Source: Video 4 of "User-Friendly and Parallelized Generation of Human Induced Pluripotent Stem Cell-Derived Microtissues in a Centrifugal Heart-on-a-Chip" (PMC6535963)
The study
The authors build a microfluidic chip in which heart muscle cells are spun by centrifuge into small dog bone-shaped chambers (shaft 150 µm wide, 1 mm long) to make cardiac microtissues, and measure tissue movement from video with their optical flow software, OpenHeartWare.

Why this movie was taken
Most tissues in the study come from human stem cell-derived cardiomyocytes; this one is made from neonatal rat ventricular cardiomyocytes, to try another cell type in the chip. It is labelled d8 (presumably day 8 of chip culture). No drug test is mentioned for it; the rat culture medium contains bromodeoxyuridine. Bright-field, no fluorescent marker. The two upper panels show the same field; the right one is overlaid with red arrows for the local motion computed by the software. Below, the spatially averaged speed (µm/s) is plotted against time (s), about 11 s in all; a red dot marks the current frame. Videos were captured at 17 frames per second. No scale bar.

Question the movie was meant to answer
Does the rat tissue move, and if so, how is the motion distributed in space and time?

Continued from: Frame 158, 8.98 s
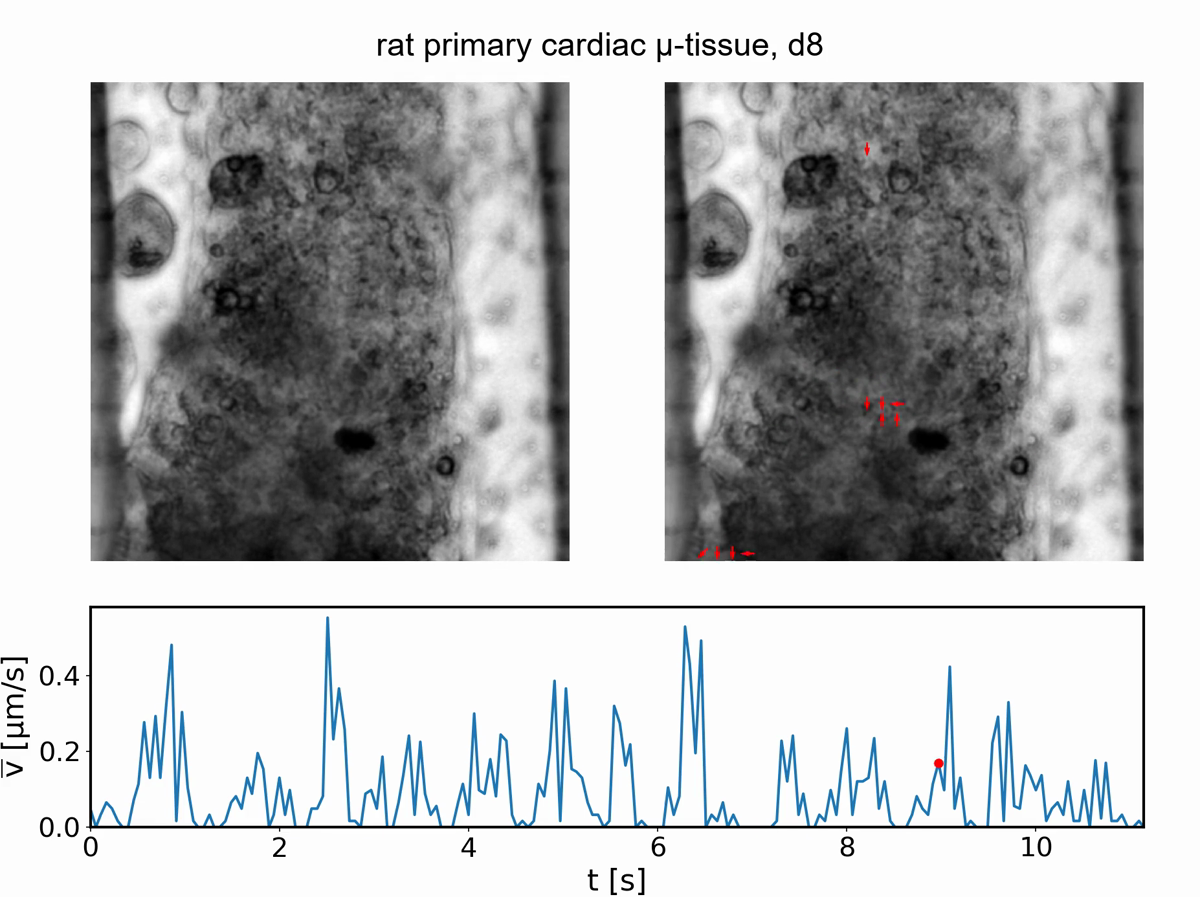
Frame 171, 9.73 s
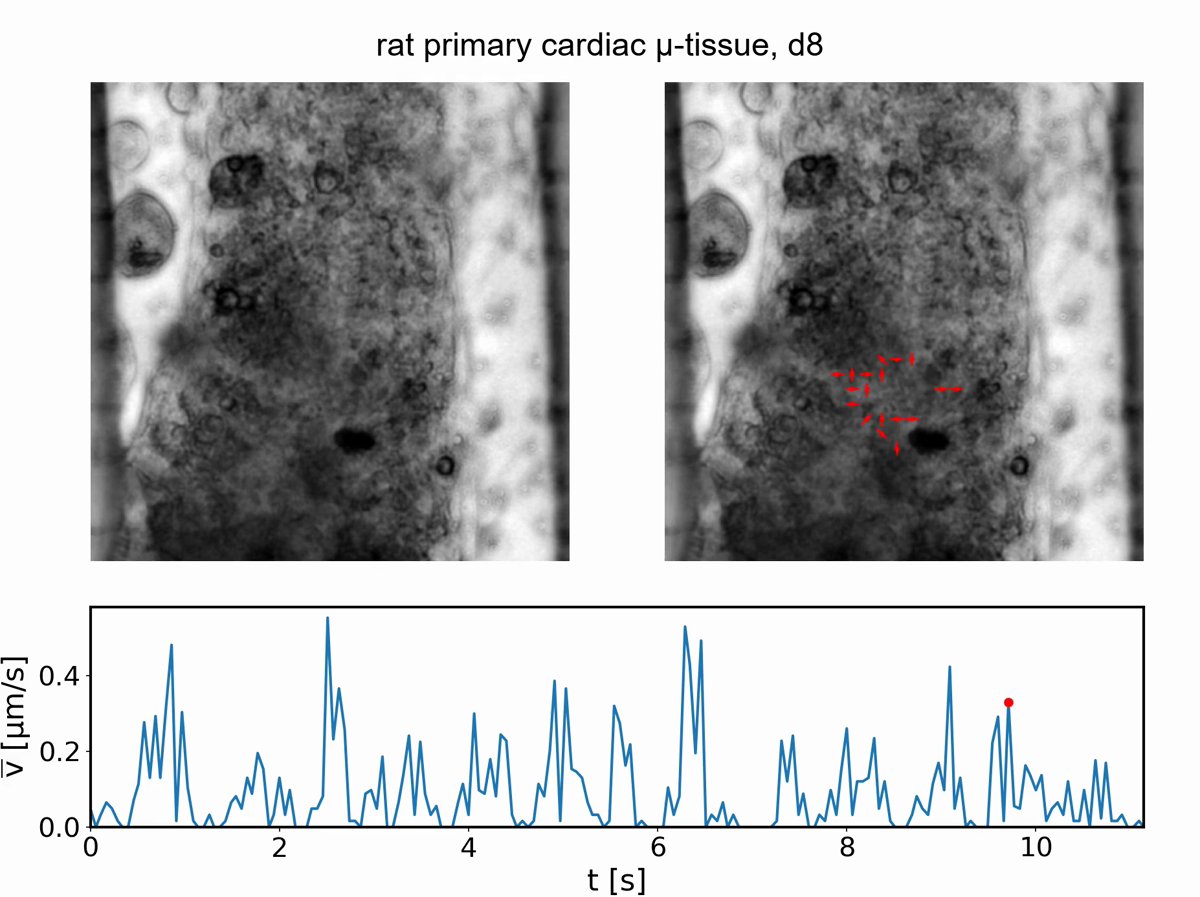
The core's weak movement at 8.98 s is released by 9.09 s, while the far-end muscle makes a brief stroke and the core then twitches fully on its own. At 9.10 s vectors beside the large vesicle-like body line up along the strand, mostly away from the core, and mean speed reaches about 0.42 µm/s. The far end passes from a slight shift toward the core to a larger one away from it by 9.21 s, when vectors already point back. Tissue on both sides of the site moves away from the core together, as at 4.06 s, so cells beyond the field are probably pulling it.

The gapward patch gives a small beat near 9.32 s, too weak to yield more than a stray vector, keeping its spacing of about 0.9–1 s.

After stillness in the vectors at 9.38–9.50 s, the core contracts. Its vectors at 9.61 s match those of the core twitches at 0.86 and 4.92 s, and by 9.73 s every shared one has reversed, so the second peak (about 0.33 µm/s) is re-lengthening. The core thus twitches about every 4–5 s with a constant pattern. The far end stays silent, again arguing against reliable coupling.

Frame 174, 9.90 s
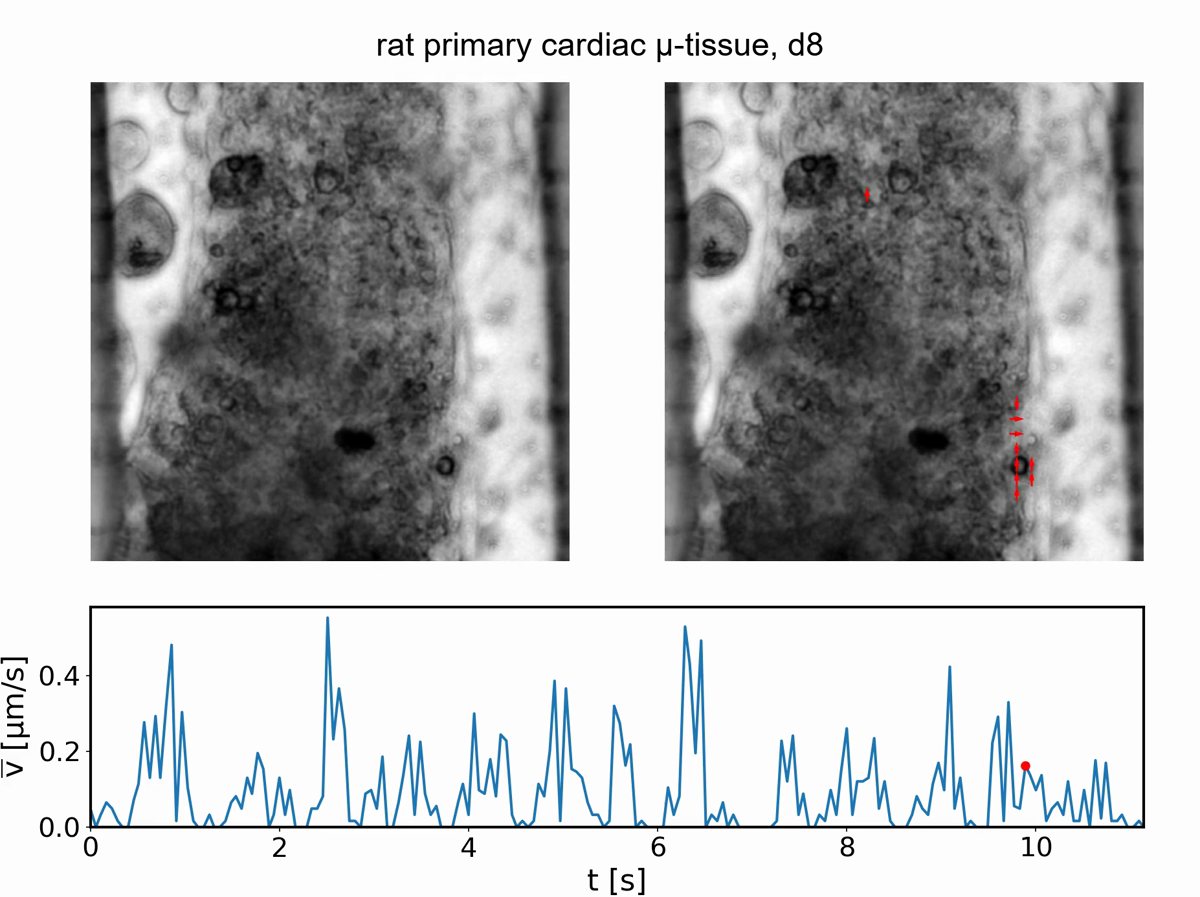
The core muscle finishes relaxing and the ring-body margin begins to move, another handover between patches rather than one beat. Core motion collapses within one frame interval, leaving two vectors and a mean speed near 0.06 µm/s at 9.78 s; the core tissue still holds over half of its displacement then, and only about a fifth at 9.84–9.90 s, so the last part of the return goes undetected by the vectors.

A lone marginal vector at 9.84 s becomes a cluster around the ring-like body by 9.90 s, at about 0.16 µm/s. Most vectors run along the edge, and all those in places that moved at 2.52 s point the same way as then, so this is probably the start of another contraction of the same cells, smaller so far. It comes only about 1.8 s after the 8.12 s twitch, against 3.0 and 2.6 s before, so the margin does not keep a steady beat. The core could have triggered it, but earlier core twitches left this margin quiet for at least half a second.

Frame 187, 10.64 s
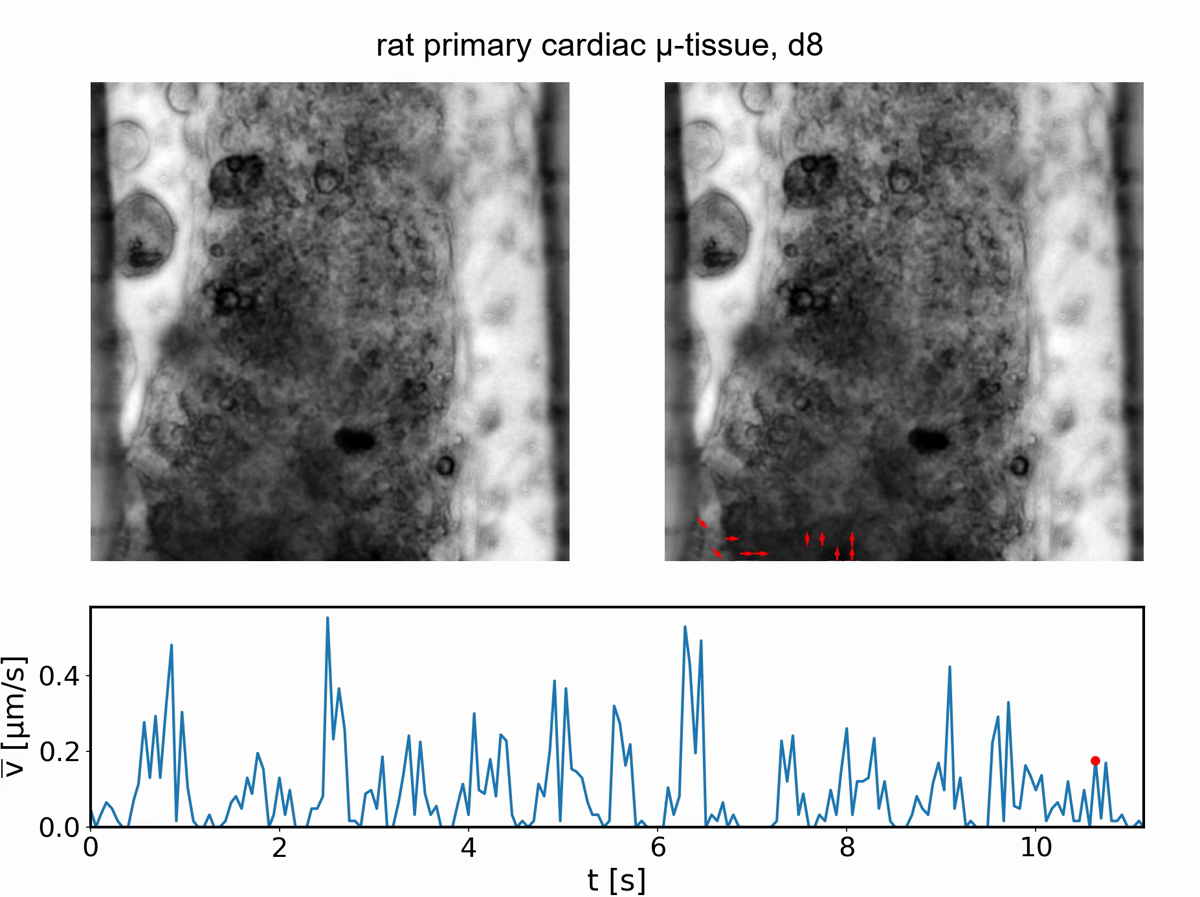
The muscle at the dense end now twitches weakly by itself, after the ring-body margin has relaxed. The marginal cluster keeps the converging arrangement until about 9.95 s and by 10.01 s every shared vector has reversed; the edge is most displaced near 10.01–10.07 s, at a little under half the displacement seen at 2.63 s. It is thus a small but genuine shortening and return. The gapward patch follows with a faint beat near 10.3 s, about 1 s after its last, with scattered vectors at 10.24 and 10.35 s in and around it.

By 10.53 s a compact group of dense-end vectors points along the strand away from the core. At 10.64 s those that remain in the same places have reversed, and others appear toward the wall-side corner, at about 0.17 µm/s. Mean speed drops nearly to zero between these moments, so the two peaks are one twitch, shortening and then re-lengthening.

The core and gapward patch stay silent meanwhile, unlike at 6.29 s. Each site can therefore move without the other, so their link is unreliable both ways. Probably this pull, about a third of the earlier one, was too weak to drag the linking tissue, which stays put.

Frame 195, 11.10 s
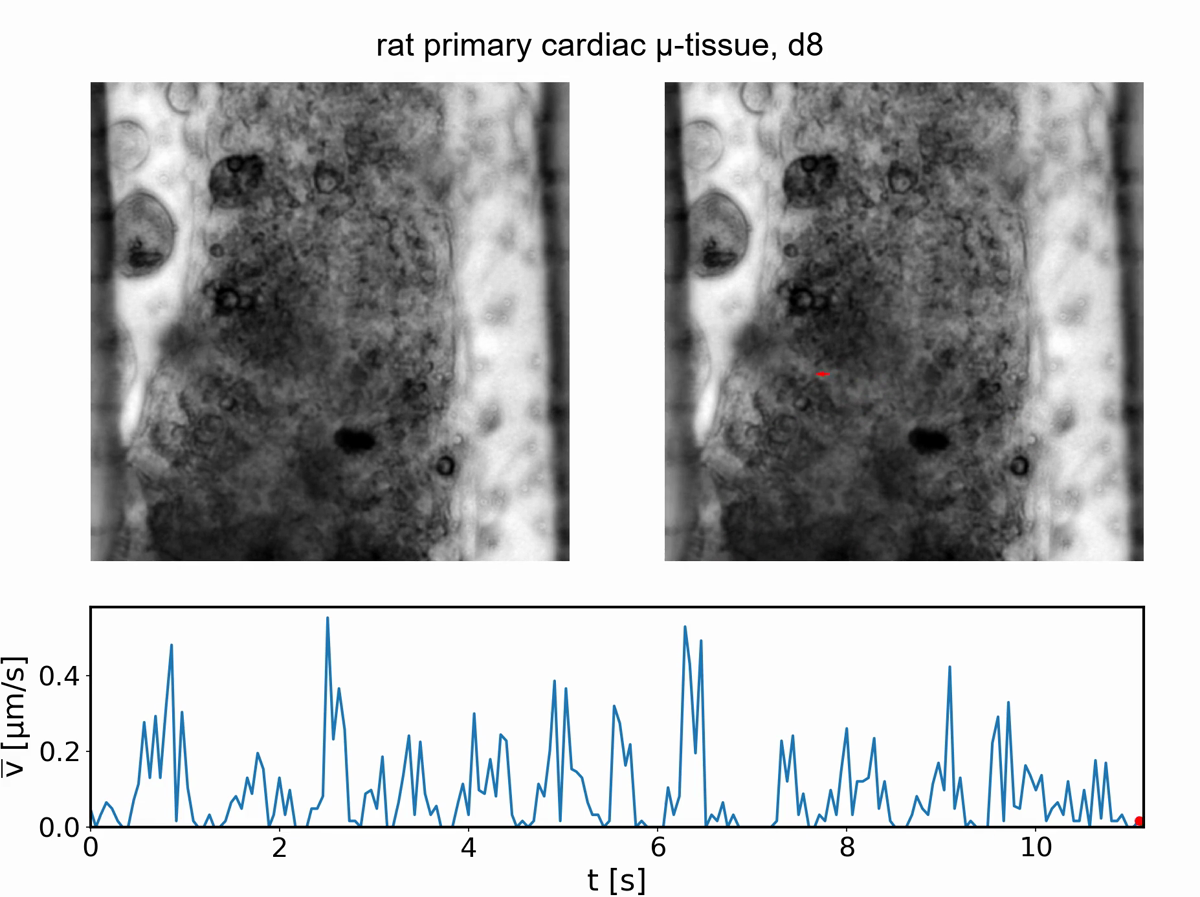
The dense end finishes its weak twitch and the far-end muscle takes over once more before the strand comes nearly to rest. Mean speed drops almost to zero at 10.70 s, then rises to about 0.17 µm/s near 10.75 s, when seven vectors beside the large vesicle-like body point along the strand toward the core. The tissue there is displaced that way, peaking near 10.87 s. A few vectors at the dense end's wall-side corner accompany them. After 10.87 s only one or two vectors appear at a time. Those in the gapward patch at 10.93 and 11.10 s coincide with a last faint displacement there near 11.0 s, probably another beat of that patch, though close to noise.

Over about 11 s, then, the rat muscle moves in brief local twitches, never the whole strand. The gapward patch keeps a fairly regular beat, about 0.94 s apart, while the core fires every 4–5 s, the margin every 2–3 s, and the dense end rarely. Patchy gap-junction coupling, intervening fibroblasts or dead cells, and immature or damaged myocytes could each explain this. Voltage or calcium imaging would be needed to separate failed excitation from excitation without visible shortening.

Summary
The tissue is a compacted strand of neonatal rat ventricular muscle. In such myocytes generally, depolarization admits calcium, store release activates the sarcomeres, and reuptake lets them relax, while gap junctions can synchronize neighbours. Here small groups twitch separately, each with its own repeated pattern of shortening and return lasting about 0.2 s. A patch between the core and the debris-containing gap beats steadily, from about 0.7 s to 10.3 s and probably once more near 11.0 s. The core beside it contracts only at about 0.9, 5.0 and 9.7 s. The ring-body margin contracts at about 2.6, 5.7, 8.2 and 10.0 s, and possibly weakly at 0.3 s. The far-end site moves repeatedly, including 0.8, 3.1, 4.1–4.2, 8.1, 9.1 and 10.8 s. The dense end moves strongly with the gapward patch at 6.29–6.52 s, drags the tissue between them, and twitches alone at 10.53–10.64 s. The gapless-looking stillness from 6.85 to 7.2 s falls between two ordinary gapward beats. The strand's outline never visibly shortens as a whole, so any work done is local.

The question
The tissue does move: vectors recur in the same places, and they reverse in order at 0.86–0.97, 2.52–2.63, 4.92–5.03, 5.55–5.72, 6.35–6.47 and 9.61–9.73 s, as contraction and relaxation should. In space, motion is patchy, with no whole-strand beat. In the human stem cell-derived tissues of two companion movies, by contrast, motion fills most of the strand at each regular beat. In time, the averaged trace looks irregular because it sums several rhythms. The gapward patch is fairly regular, with a mean interval of 0.94 s (0.7–1.1 s), close to the 1 Hz typical of neonatal rat monolayers (PMC4452796); the core's intervals are 4–5 s and the margin's 2–3 s. The plotted speed mainly counts places that move a detectable step, so weak beats are missing from it and its peaks do not measure how fast cells shorten. Motion alone cannot establish what drives it.

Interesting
First, patches probably within about 100 µm keep different rhythms, and their order changes: the far end follows the gapward patch at 0.8 s but precedes it at 4.2 s. Independently beating rat myocytes usually synchronize within about 90 minutes of contact (PMC517946), so poor coupling, dead cells or intervening non-muscle cells are likely. Confidence is moderate to high that the patches are not locked together, but silent excitation cannot be excluded. Calcium or voltage imaging, pacing from one end, and connexin-43, troponin and vimentin staining would test this.

Second, tissue between gapward patch and dense end is displaced and returns (6.29–6.52 s) while the chamber wall stays still, so one group may drag another through adhesions and matrix, with elastic recoil aiding relaxation. Confidence is moderate. Faster imaging with calcium, before and after blebbistatin, would separate passive from active motion; cutting the linking tissue would test the tether.

Third, the far end moves in two ways. Sometimes tissue on either side closes in on a point inside the field (0.80, 3.09, 4.18 s); sometimes the whole line shifts away from the core (4.06, 9.21 s). A local group and muscle beyond the field probably both pull on it. Confidence is moderate, since the shifts are small. Imaging the whole shaft while mapping calcium would locate the sources.

